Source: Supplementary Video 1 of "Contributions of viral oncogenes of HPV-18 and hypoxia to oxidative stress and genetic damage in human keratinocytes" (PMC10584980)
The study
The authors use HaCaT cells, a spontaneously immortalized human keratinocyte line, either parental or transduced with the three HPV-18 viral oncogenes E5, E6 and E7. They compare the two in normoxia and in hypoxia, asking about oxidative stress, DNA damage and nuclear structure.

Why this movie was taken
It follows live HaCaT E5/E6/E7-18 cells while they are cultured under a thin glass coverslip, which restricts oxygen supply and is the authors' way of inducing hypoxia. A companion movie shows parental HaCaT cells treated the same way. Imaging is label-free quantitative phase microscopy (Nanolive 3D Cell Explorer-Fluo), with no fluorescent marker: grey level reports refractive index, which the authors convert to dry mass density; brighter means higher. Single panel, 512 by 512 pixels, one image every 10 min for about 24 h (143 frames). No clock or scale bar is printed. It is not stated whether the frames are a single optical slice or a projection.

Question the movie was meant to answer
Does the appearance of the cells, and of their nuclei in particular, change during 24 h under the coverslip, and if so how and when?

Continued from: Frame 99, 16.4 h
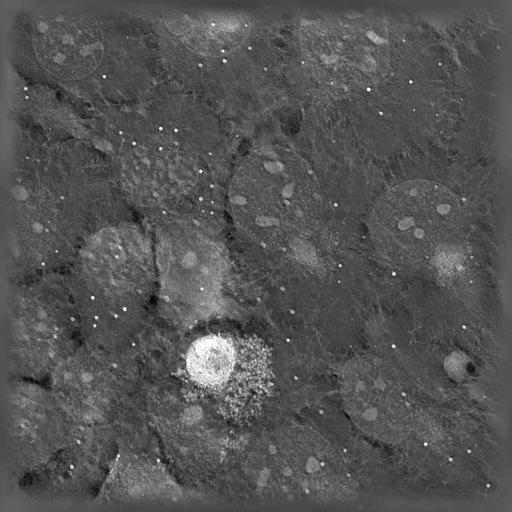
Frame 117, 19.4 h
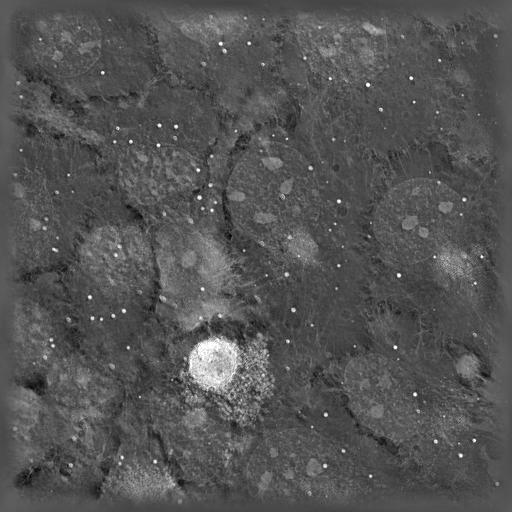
The sheet is now nearly static. Central and right-hand nuclei keep almost the same nucleolar positions for three hours, so the movement and rotation seen earlier have largely stopped, and I see no new rounding or division. Falling ATP under low oxygen could limit actomyosin and motor activity, but crowding remains an alternative.

The nucleoplasm of the undivided cells keeps becoming grainier, gradually and without a sharp step, and several nuclear rims fade further, including those near the top. Nucleoli persist, and none fragment or condense. Slow chromatin or envelope change fits; overlying cytoplasm could add to it.

The oval-nucleolus cell is the main exception to the stillness: from about 17.9 h its end facing the sphere becomes denser, probably through local thickening or organelle accumulation, while its nuclear fold becomes hard to trace. The vesicular cell keeps its granule collar, so the clustering is now stable, and the intact sphere gives no sign of digestion.

The tiny dense particles hold nearly fixed positions while new ones bring the number in view to between 110 and 120. Lipid droplets stored in quiet cytoplasm would fit, but their immobility also allows surface-bound debris.

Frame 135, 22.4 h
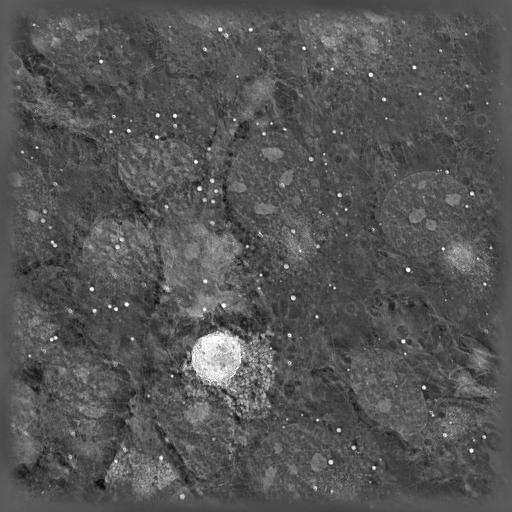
The sheet as a whole stays still, but the keratinocytes' cytoplasm changes. Small, round, low-index spots, some ringed, become frequent beyond the sphere and in the cytoplasm around the central and right-hand nuclei from about 21 h. They are probably vacuoles, perhaps macropinosomes or swollen endosomes, and could signal metabolic or acid stress, though gaps between thin cell edges are possible.

Only local margins still move. Above the central cell, a narrow strip of cytoplasm in the cleft becomes a tapered process with a denser, pointed end between 20.9 and 21.9 h and persists. Beside the granular cell at the lower margin, flat cytoplasm extends upward while its boundary cleft shifts. Actin-driven protrusion into free space, or tension on existing margins, could explain both, and either shows that energy has not failed completely.

The upper corner nucleus and oval-nucleolus cell lose nucleolar contrast from about 21.4 h. Brief focus losses at 21.9 and 22.2 h contribute, but their recovery is incomplete. Central and right-hand nucleoli remain separate inside grainy nucleoplasm, without pyknosis or fragmentation. The sphere and granule collar persist.

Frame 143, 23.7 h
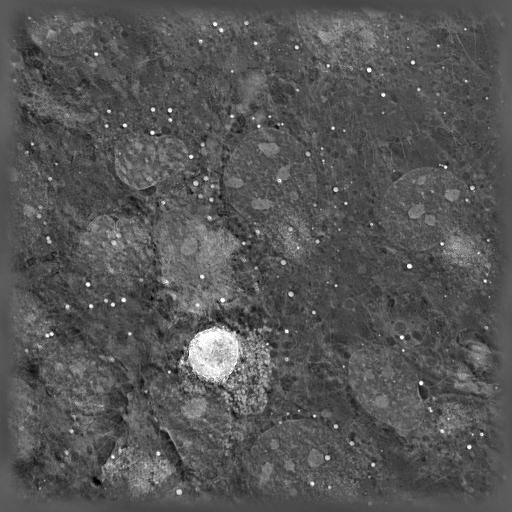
The keratinocytes end the 24 h still joined in a living sheet, but vacuolated and almost motionless. The small, ringed, low-index spots have spread to most of the flat cytoplasm, nearly twice as many as at about 20 h. They are probably vacuoles and would fit metabolic or acid stress.

A few margins still move. Beside the granular cell at the lower edge, one boundary loosens from about 22.9 h into a low-index gap crossed by fanning fibres, and the opposite cleft gains a sharp, dense lip. These are probably retraction fibres or residual junctional tethers under actomyosin tension. A small gap also opens against the lower right nucleus from about 22.5 h, and the pointed process above the central cell loses density.

The upper corner nucleus regains distinct nucleoli, and several rims sharpen, including the large lower nucleus's. The contrast loss I reported at 22.4 h was therefore mostly focus, as some earlier rim fading may have been. The grainy nucleoplasm does not revert.

The undivided nuclei stay large, with separate nucleoli and no pyknosis or fragmentation, so no sheet-wide nuclear collapse occurs. I saw no division completed after 9.0 h, which fits slowed cycling, but the few cells here cannot establish it. The intact sphere, its granule collar and the dense particles persist. Oxygen was not measured, and subtler DNA or chromatin damage would escape this contrast.

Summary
These oncogene-expressing keratinocytes behave as a motile, dividing epithelial sheet that stops moving under the coverslip. From 0.3 to about 9 h, contacts open and close while margins retract and advance, probably through shifting actomyosin tension, adhesion turnover and actin protrusion. Early contraction is reversible. Three cells divide. An edge cell rounds at about 3.5 h and has two daughters by 4.7 h. A second edge cell, partly out of view, rounds at 7.0 h, shows a dense central mass from 7.5 h, and most plausibly splits by 8.3 h. The bar-nucleolus cell rounds at 8.0 h, shows a metaphase plate at 8.3 h, anaphase at 8.8 h and separate daughters by 9.0 h. These regain nuclear rims by about 10 h and many small nucleolar bodies by 11.7 h.

Movement of cells past one another halves by about 11 h, falls to roughly a tenth by 13.4 h, and does not recover; only local margins move at 20.9–23.7 h. Wide clefts largely disappear as flat cytoplasm covers them. Dense particles accumulate, low-index vacuole-like spots multiply after about 21 h, and one cell's granules collect around a dense sphere. Falling oxygen, nutrient depletion, acidification and crowding could each contribute; in other work the same cell line becomes hypoxic and its medium acidified under coverslips, more so far from the oxygen source [PMC9755289].

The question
Yes, gradually and without nuclear collapse. Cell appearance changes from about 10 h: compare the sharp clefts and sparse particles at 7.5 h with the flat, vacuole-speckled sheet and over a hundred particles at 23.7 h.

Nuclei change later. In three undivided nuclei followed through the movie, nucleoplasm is smooth until about 13.5 h, then becomes steadily grainier; by 23.7 h its fine texture is about one and a half to two times the earlier level. Nucleoli stay sharp and separate and nearby cytoplasm does not coarsen, so focus alone does not explain it, though overlying material could contribute. There is no pyknosis or fragmentation. The 8.8 h daughters' nuclei were indented for hours (from 10.0 h in one, about 13 h in the other, to about 15 h).

The parental HaCaT companion movie also loses movement by about 15 h, gains particles and low-index spots, and shows an equal or stronger rise in nuclear grain at about 14.5–16 h. These changes are therefore not special to the oncogene-expressing cells. That is one field per line, and neither movie is a normoxic control, so the cause cannot be assigned to hypoxia.

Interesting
1. Small, round, dense particles increase from about ten at 7–9 h to over a hundred at 20–23.7 h, and accumulate in the parental movie too. They could be lipid droplets, since hypoxic cancer cells store triglyceride by suppressing lipolysis [PMC5739538]. I am confident of the increase, moderately of the identity; surface debris is possible. BODIPY staining with and without a DGAT inhibitor, in controlled normoxia and hypoxia, would test this.

2. The 8.8 h daughters still have mottled nuclei with many small bodies at 23.7 h, about 15 h after division, whereas the edge daughter born at 4.7 h showed a few clear nucleoli within about 8 h. Nucleolar fusion or ribosomal RNA synthesis may be impaired later under the coverslip. My confidence is low to moderate: few nuclei, and the general rise in nuclear grain overlaps with this. Fibrillarin imaging with nascent-RNA labelling after mitosis in both oxygen conditions would test this.

3. The dense sphere persists for about 22 h while its probable host packs granules into a collar beside it, evident by 16.4 h. This could be a stalled engulfed corpse. Association is clear, internalisation unproven. Optical sectioning with membrane, LAMP1 and pH-sensitive markers would test this.

